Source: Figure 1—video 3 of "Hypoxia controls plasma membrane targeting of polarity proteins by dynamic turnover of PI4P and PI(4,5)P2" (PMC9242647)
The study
The authors change the oxygen supply to living Drosophila ovaries, film the follicle epithelial cells, and test how low oxygen affects two plasma membrane lipids, PI4P and PIP2, and proteins thought to bind the membrane by electric charge.

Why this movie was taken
It follows a PI4P sensor and the polarity protein Lgl in the same cells, without any gene knock-down. A dissected ovary in halocarbon oil sits on an air-permeable membrane in a small chamber, flushed with 0.5% O2/99.5% N2 (hypoxia) and later with normal air (reoxygenation). Left, green: P4M×2::GFP, which binds PI4P, a lipid found at the plasma membrane and on endosomes and Golgi. Right, magenta: Lgl::mCherry, expressed from the endogenous gene. Both panels show the same field. Confocal, 25 °C. The clock (hr:min:sec) runs from 00:00:00 to 01:35:30. The time of the gas switch, the frame interval and the scale are not given for this movie; the clock text differs in colour between first and last frames, with no explanation.

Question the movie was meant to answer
Where are the PI4P sensor and Lgl within the cells as oxygen is lowered and then restored, and how does the timing of any changes compare between the two?

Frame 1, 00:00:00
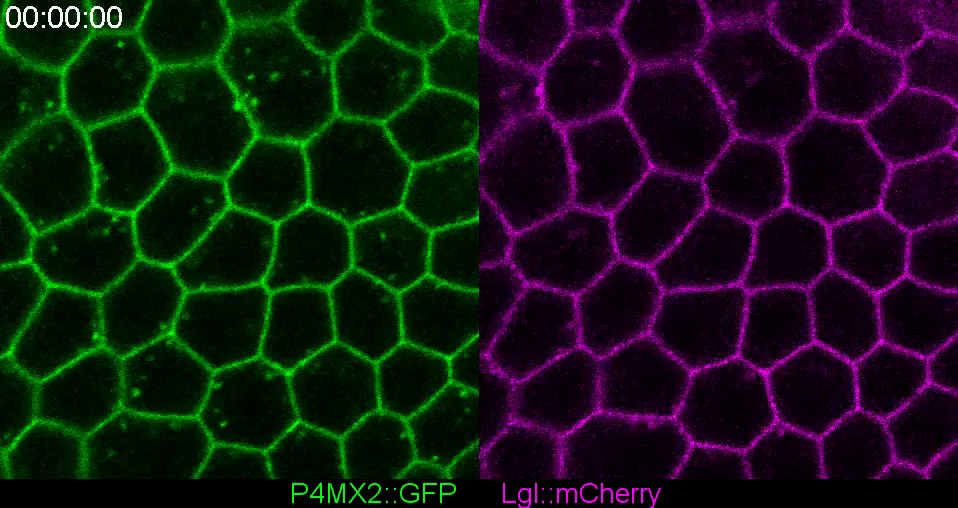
The follicle cells form a single-layered epithelium around the germline, seen here in optical section as a sheet of polygons; each shared border is two lateral membranes pressed together. These membranes keep PI4P on their inner leaflet, where, from other work, kinases such as PI4KIIIα make it from PI using ATP while phosphatases and conversion to PIP2 consume it. PI4P and PIP2 give the inner leaflet much of its negative charge. Lgl, which helps define the basolateral domain, carries a positively charged stretch that binds this surface; apically, aPKC phosphorylates that stretch and drives Lgl off. Low oxygen should reduce ATP, so the experiment asks whether PI4P and Lgl leave the membrane, in what order, and whether they return with air.

At this starting point both are at the membrane. The P4M×2 sensor outlines every cell continuously and also marks scattered puncta inside some cells, probably PI4P-bearing endosomes or Golgi. Lgl follows the same borders but is largely absent from those puncta. The cell interiors are dark in both channels and no nucleus stands out as a darker core, so little of either protein appears free in the cytosol. This looks like a well-energised, polarised epithelium, although the frame does not tell when the low-oxygen gas was started.

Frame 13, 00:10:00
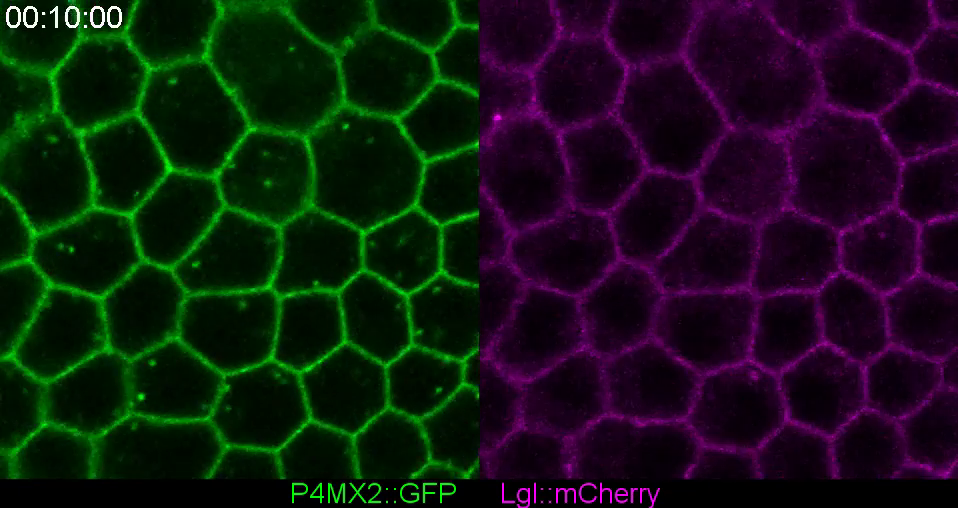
Lgl has begun to leave the lateral membranes while PI4P stays. The Lgl outlines dim slowly at first, by about a fifth over the first seven minutes, then faster, so that by 10 minutes their contrast is roughly half. From about 7 minutes a faint Lgl haze appears inside many cells, often around a darker core that is probably the nucleus. Bleaching or focus could contribute to the early dimming but would not by themselves add signal to the cytoplasm, so Lgl is probably being released. The P4M×2 sensor still outlines every cell continuously, within about a tenth of its starting contrast, and marks mobile puncta, so no clear PI4P loss precedes Lgl's departure.

If hypoxia has begun, falling ATP may first weaken another part of Lgl's attachment, perhaps PIP2, which is not imaged here; phosphorylation by aPKC is an alternative. A few cells near the top show haze in both channels and altered outlines, more likely a shift in the optical plane than local release.

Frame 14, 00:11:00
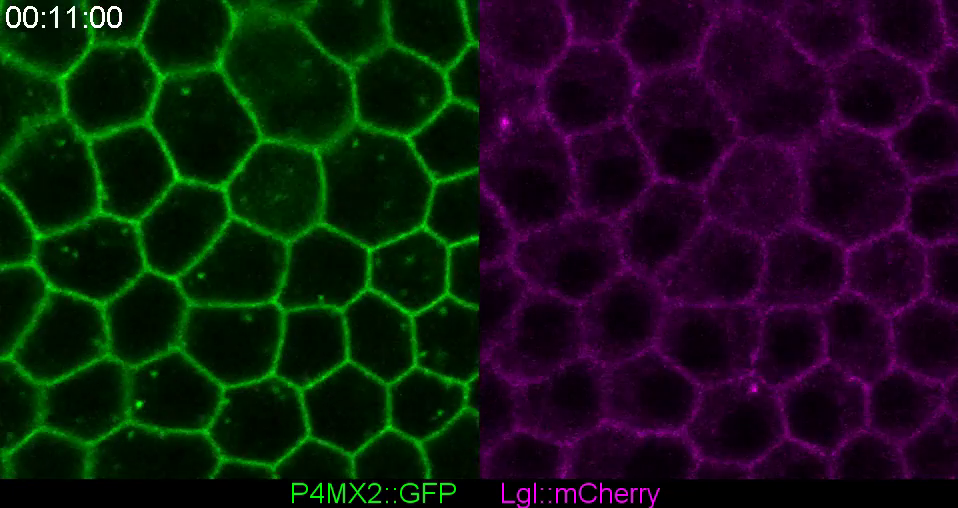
Lgl's release into the cytoplasm is now clear and runs at its fastest: within one minute its outlines lose about another quarter of their contrast across the sheet, while a diffuse signal fills the cytoplasm and sharply sets off a dark, rounded core in most cells. That core is almost certainly the nucleus, which the freed Lgl does not visibly enter. Signal rising inside as the borders dim means redistribution, which bleaching cannot explain. The cells also shift sideways in this minute, but the sensor outlines stay equally strong, so loss of focus does not explain the fading Lgl either. All parts of the sheet change together, as expected if a shared fall in oxygen lowers their ATP.

PI4P still lines every membrane, with no comparable rise in cytosolic sensor, so Lgl is leaving while substantial PI4P remains. PI4P alone therefore seems insufficient to hold Lgl here; PIP2 loss could contribute, though aPKC phosphorylation remains possible. One caution is that the tandem P4M×2 sensor probably binds tightly enough to hide a partial PI4P decline.

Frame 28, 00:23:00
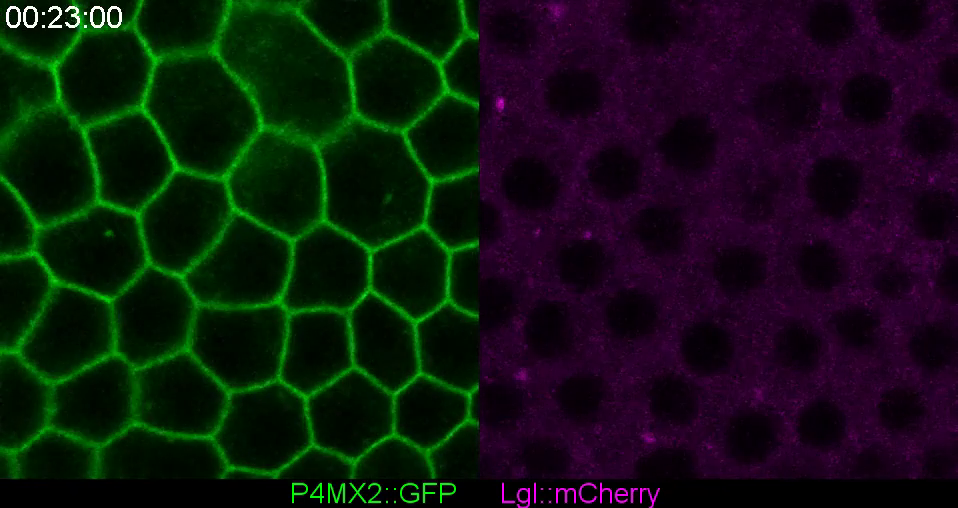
Lgl has now left the lateral membranes and spread through the cytosol. Its outlines are faint at 13 minutes, still traceable in places at 15 to 17 and gone by about 20; afterwards it stays as an even haze broken only by round nuclei, which exclude it. Cell borders are no longer distinguishable in the Lgl channel, so no obvious membrane-bound pool remains.

PI4P still outlines every cell at close to its earlier strength, so Lgl is lost fully, not just partly, while the sensor stays bound. Something other than bulk PI4P must therefore fail. Loss of PIP2 alone is not a complete answer: in a companion movie from this study a PIP2 sensor starts to fade at about the same time as Lgl but more slowly, and still outlines the cells when Lgl is mostly off. A partial drop in combined charge, or another energy-dependent attachment, remains possible.

The PI4P system does change internally: most sensor-positive puncta disappear between 10 and 18 minutes, while the outlines hold. Probably endosomal or Golgi PI4P, or the membrane traffic maintaining these compartments, fails before the plasma membrane pool as ATP falls. Movement out of the optical plane could explain individual losses, but less easily a sheet-wide decline. One punctum that persists barely moves and coincides with an Lgl spot, so it may be autofluorescent or degradative rather than surviving PI4P.

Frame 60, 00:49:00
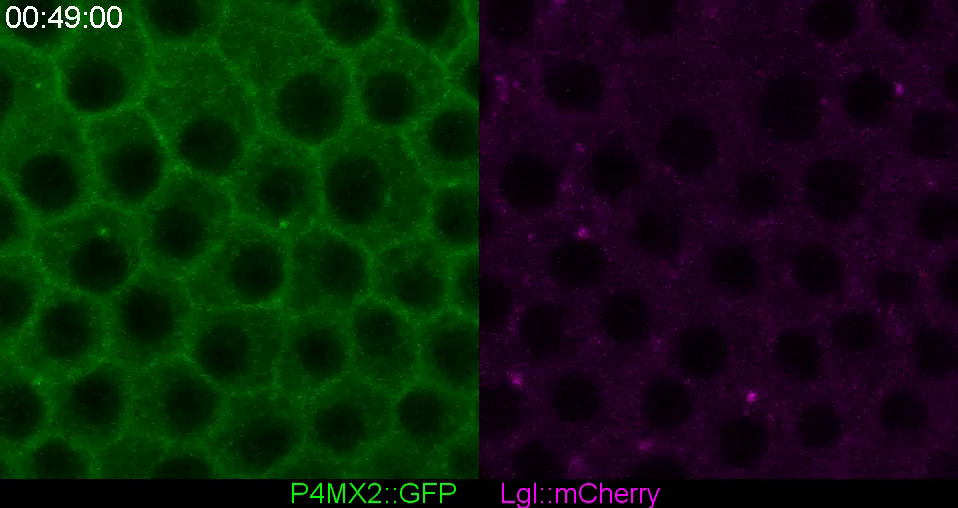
The plasma membrane is losing its PI4P, well after Lgl left. The P4M×2 outlines are still strong but already weakening from about 25 minutes, and faint sensor signal rises in the cytosol by about 28 minutes. Border contrast is down by about a third near 33 minutes and by half near 40, as the cytoplasm brightens around dark nuclei. By 49 minutes only weak, broken outlines remain, at about a quarter of their contrast. Signal gained inside as the borders fade means release, not bleaching.

Probably PI4P synthesis can no longer match its breakdown by phosphatases as ATP stays low. PIP2 dephosphorylated to PI4P may have prolonged the pool, and the sensor's tight binding may delay its visible release. The loss is already more than 20 minutes long, slower than Lgl's.

Lgl stays cytosolic, with no sign of recovery. Its haze loses about a quarter of its brightness, mostly before 36 minutes, then nearly levels while imaging continues; steady bleaching alone fits that poorly, but the cause is unknown. The one or two compact sensor puncta that persist coincide with Lgl spots, so they are doubtful evidence for surviving internal PI4P.

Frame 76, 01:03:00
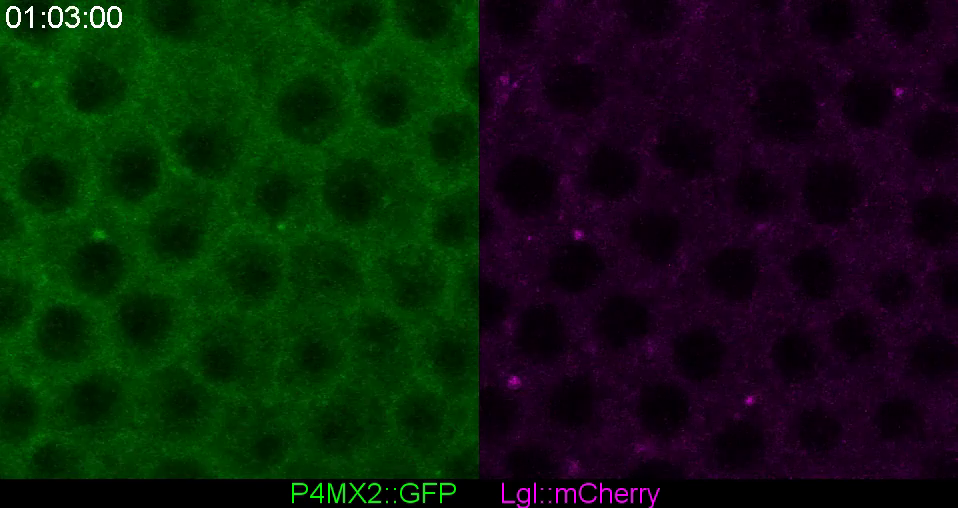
The plasma membrane has now lost its visible PI4P, finishing a decline that took over half an hour. The last P4M×2 outlines break up between 49 and 53 minutes, are barely traceable at 56 and are essentially gone by 58 to 60, leaving the sensor spread through the cytosol. Lgl left by about 20 minutes, so the PI4P pool outlasted it by roughly 40 minutes. Lgl stays cytosolic, with no sign of reoxygenation. The nuclei keep their arrangement, so the sheet has not visibly fallen apart.

Probably ATP is now too low for PI4P synthesis to offset its breakdown, and the inner leaflet has lost much of its negative charge.

Freed sensor also seems to enter the nuclei: their signal rises from about half to two thirds of the cytosolic level, while Lgl's nuclear exclusion does not change. Drift in focus would blur both channels, so slow entry of the smaller sensor is the better explanation.

Two persistent sensor puncta still coincide with Lgl spots, so they remain more likely autofluorescent or degradative than PI4P-bearing.

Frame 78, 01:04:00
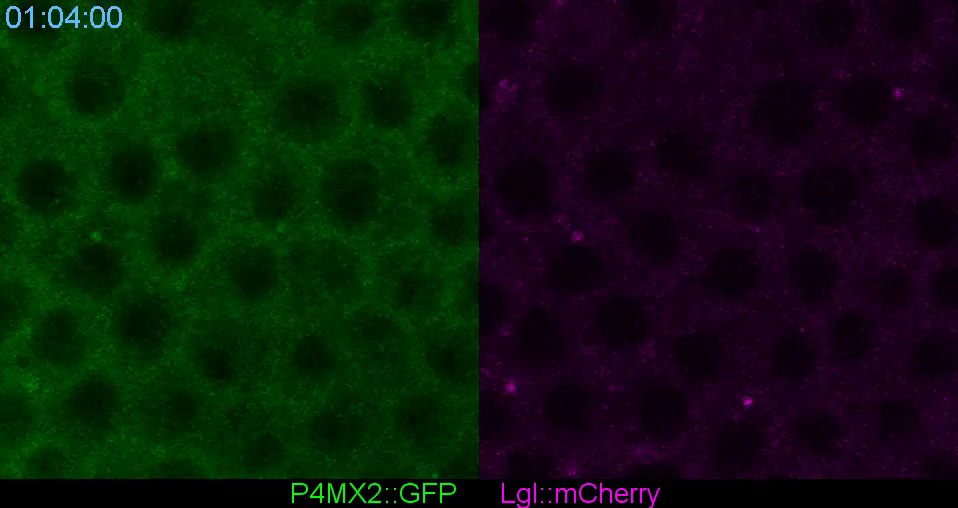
Neither PI4P nor Lgl has visibly returned to the membrane. The P4M×2 sensor and Lgl both remain spread through the cytosol around dark nuclei, with no cell outlines in either channel. The clock text changes colour at this frame, which probably marks the switch back to air, since the study's companion movies show the same change shortly before recovery; the earlier frames were then filmed under low oxygen.

The lack of a response is expected this early: oxygen must reach the cells, mitochondria must rebuild ATP, and lipid kinases must then remake PI4P from PI before the sensor can rebind. The sensor signal drops by about a fifth and Lgl slightly in this single frame, and nuclear contrast changes. A change that abrupt fits a restarted or refocused recording better than protein loss. The cytosolic sensor looks a little grainier, but not clearly enough to call new PI4P on internal membranes.

This frame therefore gives a starting point for timing recovery: both proteins off the membrane, the sheet still intact.

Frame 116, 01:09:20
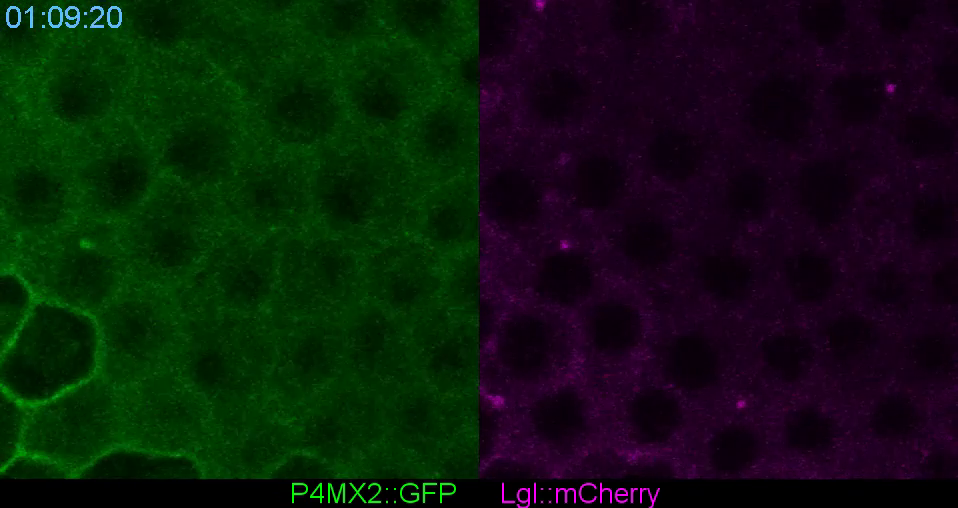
PI4P is returning to the plasma membrane, but cell by cell. Near the lower left, one follicle cell shows a faint P4M×2 outline by about 1:05:50, a clear one by 1:06:40 and a strong one by 1:07:30, while its cytoplasm empties of sensor. A few cells nearby do the same, yet immediate neighbours keep theirs cytosolic. Loss of sensor inside as the border brightens means rebinding, not a focus shift. By 1:09:20, faint outlines appear elsewhere.

This fits reoxygenation near 1:04: mitochondria probably restore ATP, letting kinases remake PI4P from PI. Sharp differences between touching cells suggest each crosses its own energy threshold; an oxygen gradient alone would hardly produce them, though it could explain the clustering.

Lgl responds in the same region without yet binding: from about 1:05 its cytosolic haze brightens by roughly 40% around the first recovering cells, but not in the far corner. That local rise argues against a sheet-wide imaging change; why Lgl brightens is unclear.

Lgl otherwise stays diffuse around the nuclei in the clearest recovered cell, with at most a hint of a rim in a cell at the edge. PI4P therefore returns before Lgl and is not enough, at least at this stage, to recruit it. Lgl may await PIP2, made from PI4P, or further recovery of membrane charge.

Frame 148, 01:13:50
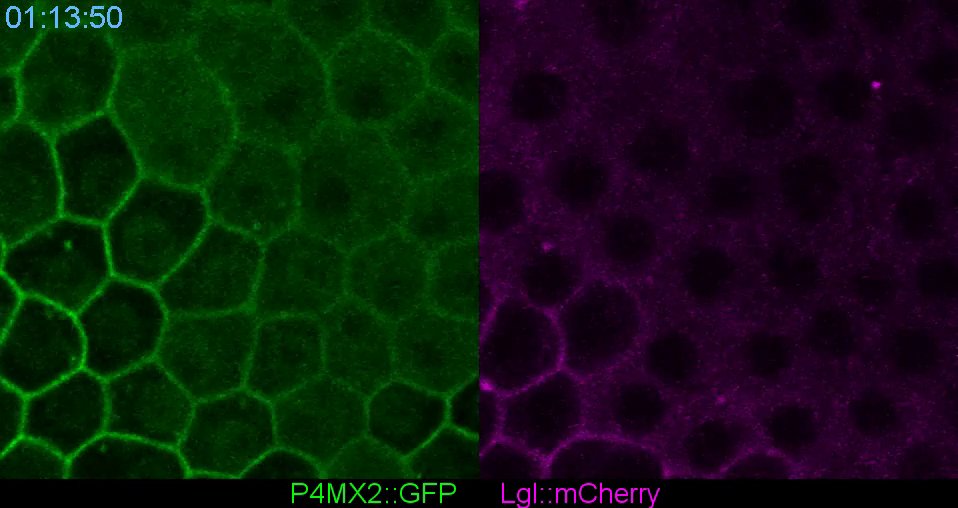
PI4P recovery has spread through nearly the whole sheet, and Lgl is now following it back to the membrane. P4M×2 outlines extend from the first recovered cells toward the opposite corner. By 1:13:50 almost every cell has a border, faint in the late ones, with sensor cleared from the cytoplasm in the early cells but still hazy in the late ones. This directional spread gives an oxygen or energy gradient a large role. One early cell far from the first group recovers ahead of its neighbours, which suggests individual thresholds, although it lies by the edge of view and may belong to a second early patch.

Lgl faintly outlines the first recovered cell by about 1:10, roughly three minutes after its clear PI4P outline. Its neighbour regains PI4P near 1:10:30 to 1:11 and Lgl by 1:13:50. Lgl therefore leaves first and returns last, as expected if it needs a higher energy state or a more fully recharged membrane; reversal of aPKC phosphorylation remains possible.

Some recovered cells retain a faint rounded sensor signal where the nucleus lies, supporting slow nuclear entry of freed sensor during hypoxia.

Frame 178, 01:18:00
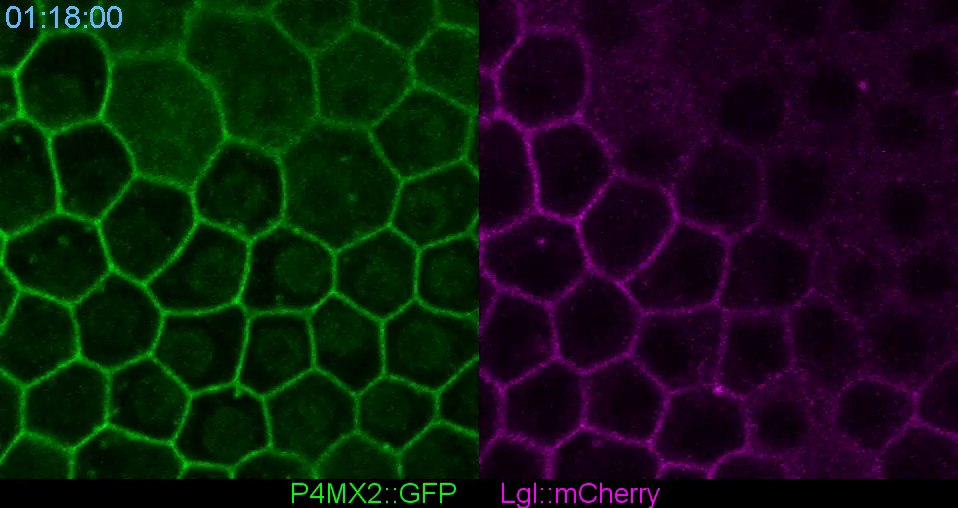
Lgl is now reloading onto the lateral membranes in a wave that trails PI4P by a few minutes. P4M×2 outlines sharpen across the sheet as the cytoplasm clears, while Lgl borders spread from the early-recovering side through about half the cells. One central cell has a strong PI4P outline by 1:15:10 but only a faint Lgl one by 1:17–1:18. Farther across, cells with clear PI4P borders still hold Lgl in the cytosol, so the lag, typically three to four minutes, recurs cell by cell. Lgl probably needs a later step. PIP2 remade from the restored PI4P may be part of it, but in a companion movie the PIP2 sensor also returns before Lgl, so PIP2 alone may not suffice.

A few large cells still show haze in both channels beside recovered neighbours, which could reflect slower energy recovery on top of the gradient. One of them shows no dark nucleus, so its section may partly graze a membrane. Because each border is two membranes, their outlines may partly belong to neighbours.

Many nuclei now hold more sensor than the emptied cytoplasm around them, strengthening the case that freed sensor entered during hypoxia and leaves slowly. Small sensor puncta also appear in some recovered cells, perhaps internal PI4P returning.

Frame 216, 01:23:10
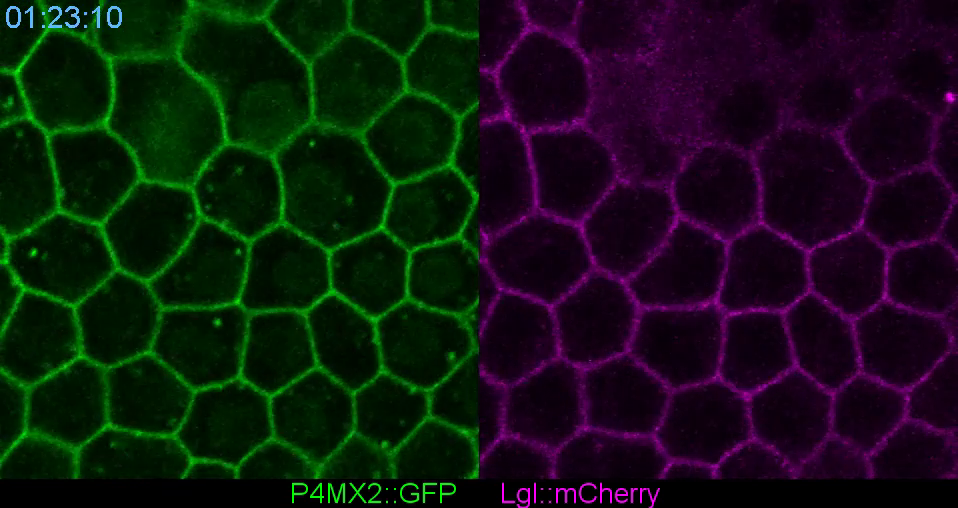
Lgl has now reloaded onto the lateral membranes of most of the sheet, and its recovery front is reaching the last-recovering cells. The lag behind PI4P persists: the large cell right of centre clears P4M×2 from its cytoplasm at about 1:18:50–1:19:40, but its Lgl outline begins only at about 1:20:30 and is nearly complete by 1:22. Lgl's cytoplasmic haze empties as borders form, so existing protein is probably rebinding; total Lgl signal in the section also rises somewhat, for reasons the movie does not show.

Along the upper edge, several cells have PI4P borders but still hold Lgl in the cytosol, and one large cell stays hazy in both channels. Restored PI4P is therefore still not sufficient for immediate Lgl binding; a later, unseen step remains likely, in which PIP2 may take part.

Internal PI4P also appears to be returning: sensor puncta become brighter and more numerous, mostly without matching Lgl spots, consistent with endosomes or Golgi. Nuclear sensor fades in many cells, supporting its slow exit and rebinding.

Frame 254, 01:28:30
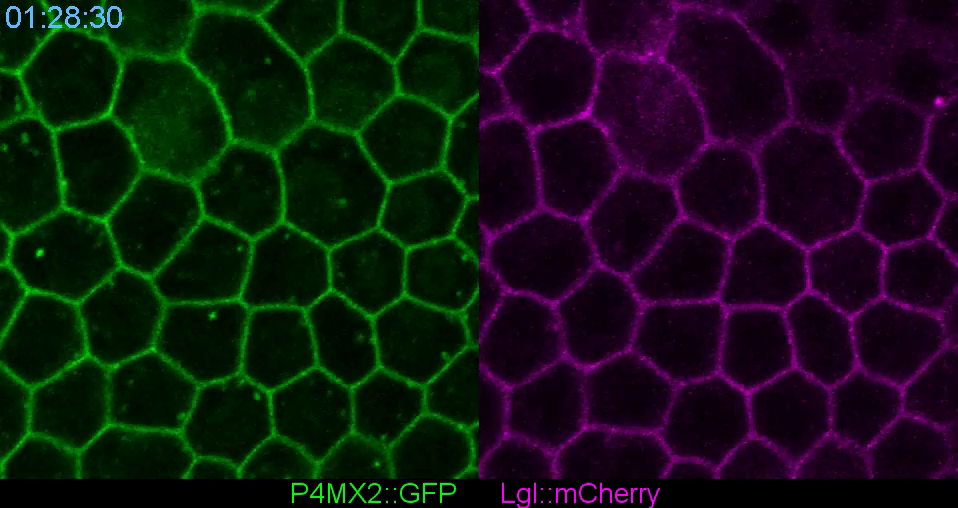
Lgl is finishing its return to the lateral membranes, with only the far upper corner still behind. The two large upper cells gain Lgl outlines in turn: the hazy one by about 1:24–1:25, then its neighbour by 1:25:50–1:26:40, whose cytoplasm clears as the border forms. In the corner, cells whose PI4P borders were already visible at 1:14 and strong by 1:18 still hold Lgl around dark nuclei, so there the lag exceeds ten minutes. Their energy supply probably supports PI4P but not yet the later step, whether more PIP2, more total charge or dephosphorylated Lgl.

The hazy cell now has borders in both channels yet keeps a grainy central signal in both, with no dark nucleus. Its membrane may partly be seen face-on because the section misses its nucleus, rather than both proteins still being free in its cytosol.

Elsewhere PI4P borders are steady, sensor puncta persist, and the remaining nuclear sensor fades, as expected if it leaves and rebinds membrane.

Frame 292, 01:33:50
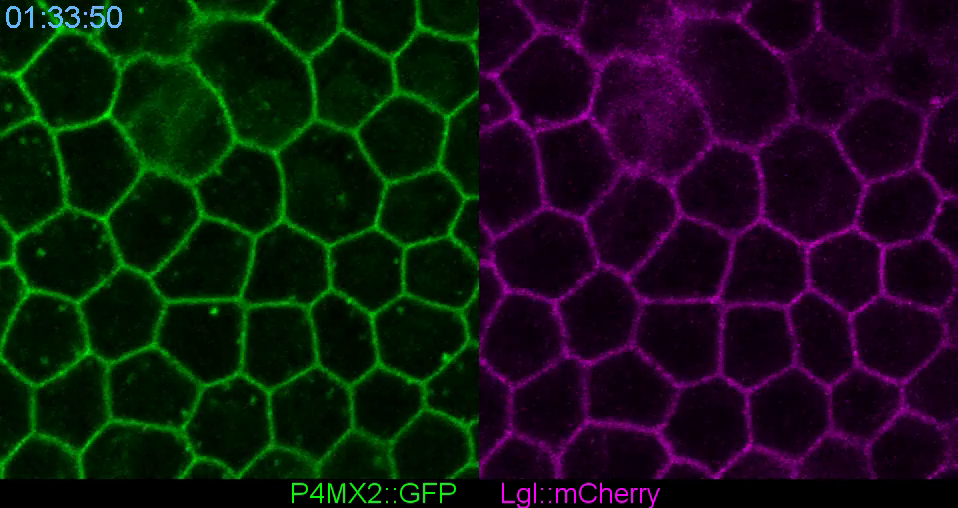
Lgl is reaching the membranes of the last cells to recover, so the epithelium has nearly rebuilt its starting pattern about 30 minutes after the probable return to air. In the far upper corner, faint Lgl outlines emerge from about 1:31, and by 1:33:50 they trace several cells along the edge. One or two neighbours still hold Lgl as haze around a dark nucleus. These corner cells had visible PI4P borders by about 1:14 and strong ones by 1:18, so their lag is roughly 15 minutes, far longer than the three to four minutes of the early cells. Slower ATP recovery probably stretches the unseen step between PI4P and Lgl binding.

Elsewhere both proteins hold nearly steady at the borders, with PI4P puncta persisting, so recovery there has levelled off.

The large hazy cell becomes grainier and streakier in both channels while keeping its borders. Lgl brightening there without border loss supports a membrane grazed face-on as focus drifts, rather than renewed release.

